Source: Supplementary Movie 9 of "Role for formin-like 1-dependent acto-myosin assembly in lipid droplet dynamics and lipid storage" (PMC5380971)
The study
The authors examine proteins linked to the actin cytoskeleton that they found on lipid droplets, the organelles in which cells store triacylglycerol. They work mostly in cultured human osteosarcoma cells (U2OS) and ask what these proteins do in droplet behaviour and lipid storage.

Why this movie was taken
It is one of a set of live recordings used to follow non-muscle myosin IIa (NMIIa), a force-generating motor protein that works on actin filaments, around droplets. U2OS cells were transfected with GFP-NMIIa (green) and given 400 µM oleic acid overnight to load them with lipid. Lipid droplets are stained with LipidTOX deep red (red). This is live Airyscan superresolution microscopy, one image per second, in a very small cropped field of 50 by 25 pixels. The file has 120 frames but only about 4 distinct images; a clock in seconds is printed, with the last frame appearing to read 3 s. Scale bar 0.5 µm. The authors added an arrow for a GFP-NMIIa site and arrowheads for particular droplets.

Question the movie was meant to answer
Where is NMIIa relative to neighbouring lipid droplets, and does its position or amount change over time as the droplets move or stay in place?

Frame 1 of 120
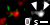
These osteosarcoma cells have been fed oleic acid overnight, so they esterify the surplus into triacylglycerol and store it in lipid droplets: neutral-fat cores wrapped in a phospholipid monolayer and its proteins. LipidTOX reports the fat. Non-muscle myosin IIa normally assembles into short bipolar filaments, roughly 0.3 µm long [PMC5829915], whose heads pull on antiparallel actin filaments using ATP. Such a motor could draw droplets together, push or pull them apart, or hold them in place; the recording asks which fits, by following where GFP-NMIIa sits as neighbouring droplets move.

At 0 s the two marked droplets are joined in their lipid signal. A rounded, lipid-rich droplet about 0.4 µm across tapers into a dimmer, elongated one, which narrows and ends in a small faint lobe. This could be touching droplets, one being drawn out, or a fusion or separation in progress; at this size, blur can bridge a real gap. Another droplet lies about 0.7 µm from the bright one and a cluster lies beyond the faint lobe. NMIIa lies in discrete patches rather than a visible coat, though dim myosin below the display cutoff would not show. One patch sits beside the junction, one overlaps the upper edge of the bright droplet, and the strongest ends almost against the faint lobe. The patches are about the size of one or a few myosin filaments, but actin is unlabelled, so position alone does not show that force is being applied.

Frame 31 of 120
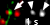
The two marked droplets part within one second, and NMIIa now fills part of the space between them, against the side of the smaller one that faces its partner. The LipidTOX bridge has gone, leaving the droplet edges about 0.3 µm apart. The smaller droplet is now compact and brighter, lying where the faint end lobe had been, while the larger one has shifted less than 0.1 µm. Surface tension would round up stretched lipid like this once its neck broke, but two touching droplets pulled apart, or the faint lobe coming into focus as a separate droplet, could look similar. The larger droplet also has a dim extension toward the neighbouring droplet farther out, mostly hidden by the arrow.

The NMIIa patch carries about four times the signal of the earlier junction patch. That patch and the stronger one near the lobe, whose sites lie 0.2 to 0.3 µm away, have both gone from where they were, and together they held about 60% of this signal. Preassembled filaments probably converged, with more entering the plane; purified full-length NMIIa slides actin at roughly 0.15 µm/s [PMC10480317], so sliding could cover part of that distance. NMIIa also continues as a strand of at least 0.6 µm, running along the edge of the lipid cluster and out of view, with a much fainter thread beyond the droplet's other end. Several filaments are therefore probably aligned along unlabelled actin. The position fits actomyosin pinching or pulling the droplets apart, but at one image per second, whether NMIIa arrived before or after separation is unresolved.

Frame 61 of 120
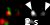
The two droplets stay apart, still about 0.6 µm centre to centre, and NMIIa stays on the smaller one's partner-facing side while rearranging around it. The compact NMIIa patch has become a slanted rod, roughly 0.5 µm long and about 30% weaker overall, that overlaps the droplet edge and extends past it. The strand toward the neighbouring cluster has mostly gone, leaving a faint remnant and a patch at the cluster. Preassembled filaments probably swivelled, slid along actin or left the focal plane. Weak NMIIa is again seen at the partner's upper edge, as at 0 s.

The smaller droplet has brightened further and now has the stronger LipidTOX signal, while its partner has lost about four fifths of its signal. Lipolysis could not empty a droplet within a second, no lipid bridge is visible, and the smaller droplet gained far less than the partner lost, so transfer does not explain it. The droplet farther out, bright at 0 s, is also faint, so the partner's side has probably shifted in depth, or the partner itself has. Focus may therefore also explain part of the smaller droplet's earlier brightening. With the gap barely wider, the remaining NMIIa could be holding the droplets apart or simply be tethered to one droplet.

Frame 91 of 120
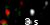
The smaller droplet stays almost in place while its former partner disappears from its position. Only barely detectable LipidTOX traces remain where the partner was, so where it went is not shown. The droplet farther out, faint at 2 s, is bright again, with a thin tail pointing back toward the vacated site. It lies within 0.1 µm of where a droplet already sat at 0 s, so the simplest reading is a resident droplet that left focus and came back while the partner dropped out of it. The partner moving there cannot be excluded, but would take roughly 0.7 µm in one second. That suits microtubule motors (dynein-dynactin moves at about 1.2 µm/s in human cells [PMC13016606]) and exceeds NMIIa sliding several-fold.

The NMIIa rod has given way to a weak patch above the smaller droplet and a thin band of roughly 0.4 µm running down its partner-facing edge and below it, together about half the rod's signal. Other weak patches lie near the vacated site. The filaments probably separated or tilted out of focus. The strong NMIIa accumulation is therefore brief, while weaker contact with the smaller droplet persists. This fits a brief pull, but with the partner out of view it neither proves one nor rules out a tether.

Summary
Oleate-fed U2OS cells store surplus fatty acid as triacylglycerol in lipid droplets, and NMIIa filaments can exert force near them by pulling on actin. At 0 s two marked droplets share a continuous LipidTOX signal, with one NMIIa patch beside the junction, another at the larger droplet's upper edge and a stronger one near the far end of the dim lipid. By 1 s the droplets have parted, their edges about 0.3 µm apart. NMIIa is strongest then, concentrated on the smaller droplet's partner-facing side, with a strand running along the neighbouring cluster and out of view. At 2 s this NMIIa has become a slanted rod still against the smaller droplet, about 30% weaker, and the partner has dimmed. At 3 s the smaller droplet remains, NMIIa around it has halved again and broken up, and the partner has vanished from its position. A tailed lipid spot farther out occupies the place of a droplet already present at 0 s, so it is more simply that droplet back in focus than the departing partner. The strong NMIIa accumulation is brief and localized, while weaker contact persists; it could reflect pulling, pinching or tethering, since actin and force were not measured.

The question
Partly answered. NMIIa above the display cutoff occupies discrete sites beside droplets rather than coating them. It lies next to the junction at 0 s (frame 1), peaks between the parted droplets at 1 s (frame 31), realigns along the smaller one at 2 s (frame 61) and weakens at 3 s (frame 91). Its position and apparent amount therefore do change as the droplets separate. More than half of the 1 s signal could have come from two patches already nearby. The movie does not show that NMIIa drives separation: its rise and the parting fall within the same one-second interval, only one pair is followed, and focal drift could alter either signal. The partner's disappearance after 1 s is probably at least partly a change of depth, so only the parting by 1 s is well supported. The movie also cannot distinguish fission of one droplet from parting of two touching ones.

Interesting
First, the lipid between the marked droplets at 0 s is dim and elongated, and narrows before a faint end lobe lying where the smaller droplet appears at 1 s. It could be a stretched neck, implying fission, or blurred neighbours. I am unsure; faster volumetric imaging, plus photobleaching one droplet to test lipid exchange across the junction, would help.

Second, at 1 s an NMIIa strand runs from the smaller droplet along the neighbouring cluster and out of view, with a faint thread past the droplet's other end. It might be an actomyosin cable that pulls the smaller droplet from its partner, or a fibre passing by; NMIIa remains at the cluster at 2 and 3 s, but nothing shows that the cluster anchors it. The strand is clear, its function speculative. Actin co-imaging, laser cutting of the strand and a non-phototoxic blebbistatin derivative would test it.

Third, the spot farther out at 3 s has a tail pointing toward the vacated site. A faint extension of the larger droplet in that direction at 1 s, and a trace between them at 2 s, hint at lipid or small droplets strung between the two. In a companion GFP-NMIIa recording, the droplet the authors mark as parting lies about 0.5 µm farther away 0.63 s later, so a fast departure, perhaps on microtubules, remains possible here. Confidence is low, because identity is lost between frames and a droplet already occupied that site. Labelled microtubules, nocodazole and faster three-dimensional tracking would test this.

